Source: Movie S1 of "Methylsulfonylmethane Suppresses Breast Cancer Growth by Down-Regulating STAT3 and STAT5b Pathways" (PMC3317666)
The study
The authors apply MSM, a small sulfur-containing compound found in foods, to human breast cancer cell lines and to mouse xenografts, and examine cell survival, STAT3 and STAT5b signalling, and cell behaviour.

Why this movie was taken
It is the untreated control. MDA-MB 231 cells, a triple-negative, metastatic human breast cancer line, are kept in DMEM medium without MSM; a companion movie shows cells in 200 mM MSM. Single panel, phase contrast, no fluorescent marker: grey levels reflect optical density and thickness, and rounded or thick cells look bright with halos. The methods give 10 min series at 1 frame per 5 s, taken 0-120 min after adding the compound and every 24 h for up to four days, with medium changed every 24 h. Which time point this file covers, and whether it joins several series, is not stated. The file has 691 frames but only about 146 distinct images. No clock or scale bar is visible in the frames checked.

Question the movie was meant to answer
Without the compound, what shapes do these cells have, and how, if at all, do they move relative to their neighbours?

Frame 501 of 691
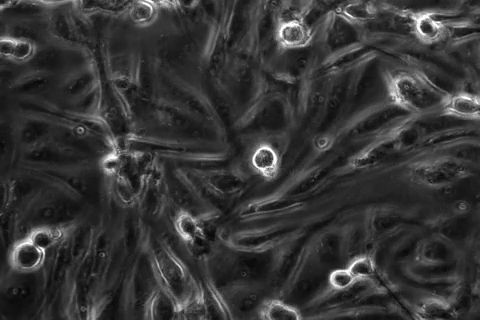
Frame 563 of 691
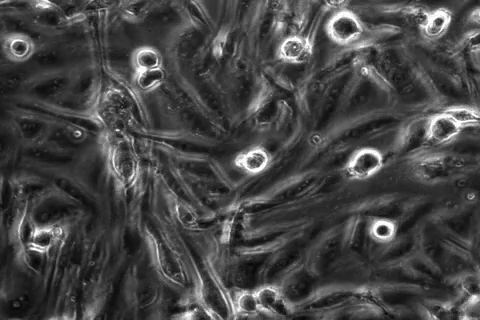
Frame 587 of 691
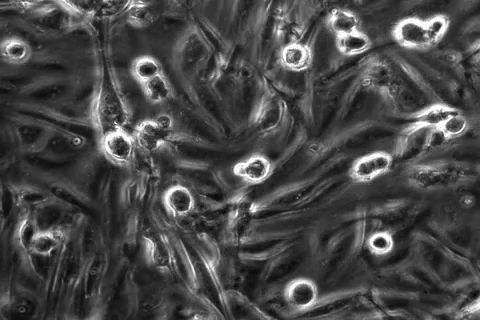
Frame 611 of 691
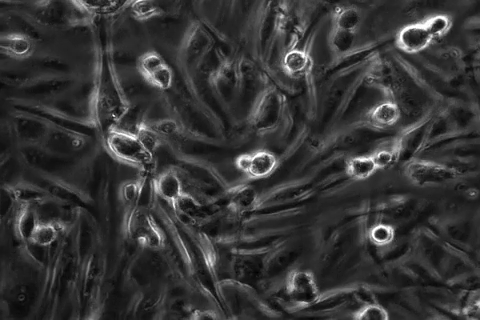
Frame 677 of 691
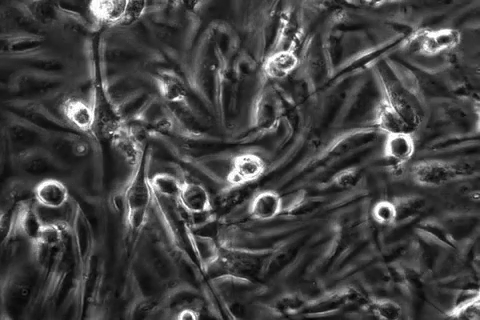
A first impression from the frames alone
Unusually long rounded hold ends in an unequal, multi-lobed split: candidate abnormal division. Seen: the cell is a sphere with a ragged knob at 530, 549, 563 and 569. It is a long oval with two or three internal dark lumps at 587-589, and an unequal lobed body at 608-611 that then flattens. Other cells are spheres in one sampled image and cleaved about 7-20 frames later (412 to 419, 471 to 491, 530 to 549), so this hold of roughly 40-55 frames is at least double. Established: aneuploid lines such as this often show delayed or multipolar mitosis. Inference: prolonged checkpoint arrest followed by unequal or multipolar cytokinesis. Blebbing of a poorly attached interphase cell is the alternative.

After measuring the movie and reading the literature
Slow cell division with a briefly pinched daughter
One untreated breast cancer cell stayed round about three and a half times longer than is typical for 23 other dividing cells in the same movie, then split in two; one half was briefly pinched into two lobes and became a single body again.

Untested first: nothing here is labelled, so spindle poles, nuclei and checkpoint arrest cannot be tested, and this is one cell in the only untreated movie.

The cell right of centre does stay round unusually long. The file repeats each image about five times, leaving 145 distinct images. The cell is flat until image 106, round from 109, first oval at 123 and cleaved at 124, and a ring score agrees. That is 14 images. All 23 other divisions I timed are shorter, 2 to 7 images, median 4.

It is not unique. One late cell is round for at least 11 images and has not divided when the movie ends. Two more may be long: one for 11 images, with an uncertain ending, and one for 6 to 10. In the drug-treated movie one cell stays round for at least 20 images before cleaving. Holds rise only weakly with time (p=0.065), so an ageing culture is possible but not shown.

The split is not the multi-way division proposed. One complete furrow makes two bodies, with areas at 1.2 to 1.4 to 1 while both are round. The left one is then pinched into two lobes for two images and is whole again by image 127. Later inequality of 1.9 to 1 is within the range of other divisions, which reach 2.1. The pinch itself speaks for something unusual: I found none like it in 21 readable comparison divisions, with two more unreadable. Another possibly slow cell shows three bodies that do not rejoin, though one may be a neighbour. The "ragged knob" is the cell's granular end, present before it rounded.

I favour a slow mitosis with two daughters and a passing cortical pinch (about 0.65). A three-poled division whose extra furrow failed is the main rival (about 0.23): this line often has extra centrosomes, and daughters that re-fuse are reported in confined HeLa cells, the nearest known result.

Real time is inferred. Figure 6Bi, the 72 h control, is the same field as frame 1. If 145 images cover a day at 10 min each, the typical hold is about 40 min and this one about 140 min.

The source text treats this movie only as evidence on migration and shape; Figures 1 and 6 and Table S1 hold no division timing. What remains is one modest further case of slow, irregular division in a cancer line.

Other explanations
1. Tripolar mitosis whose third furrow regressed, leaving one larger, perhaps binucleate daughter: about 0.23. For: outlying hold; three dark bodies in a row at 125-126; pinch absent in 21 readable comparisons. Against: no three-armed figure, only one full furrow, early areas 1.2-1.4:1, two nuclei not visible at 480x320. Needed test (histone and tubulin label) cannot be run.
2. Neighbouring cell or the granular left process supplying the extra lobe: about 0.07. For: crowded field; the granular end lies on that side. Against: the lobe lies inside the left daughter's halo and is gone in two images.
3. Blebbing interphase or dying cell: about 0.04. Against: furrow, two bodies, both flatten. The bleb-bearing bright body near (260,170) stays round to the end and does not do this.
4. Frame repetition, focus or exposure artefact: about 0.01. Repeats removed; the 23 comparison cells share the same images and flicker.
Modifier of 1 and the main reading: ageing culture or light. Holds lengthen weakly with time (Spearman 0.39, p=0.065, 23 divisions), not significant; Z and X are also late.

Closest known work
Nearest: PMC3382600 (passages read): confined HeLa with delayed mitosis, uneven and multi-daughter divisions, and daughters that re-fuse. Same: delay plus an extra lobe that rejoins. Differs: confinement, HeLa, many cells, true extra daughters. What is left as new: only one further case, in an unconfined, untreated MDA-MB-231 cell, unlabelled.
PMC4049640 (passages read): untreated MDA-MB-231 in phase contrast; irregular shape changes around division described as typical. No long hold in the passages read.
PMC12121739 (passages read): extra centrosomes in about 35% of MDA-MB-231; makes a tripolar route possible, no matching event.
PMC13325660 (passages read): spontaneous multipolar mitosis about 1-2% in MCF10A, viable progeny.
PMC5650293 (passages read): HeLa mitosis 60 min control, 203 min with Wee1 inhibitor; scale only.
PMC10620154 (abstract only): light prolongs mitosis in fluorescence imaging.

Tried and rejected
Raw frame counts as time: images repeat about 5 times. Automatic tracking alone: slipped for X and started late for K and H, so onsets are eye readings with the score as a check. Ring-fitting script with no output: replaced by a check. Daughter inequality as a sign of abnormality: rejected, others reach 2.1:1. Counting X among the pinch comparisons: dropped, as its division is uncertain. Pinch test on the five divisions first left out (G, L, R, V, Y): run; no match in G, R, V; L and Y unreadable. Published mitotic duration for untreated MDA-MB-231: not found (no match).

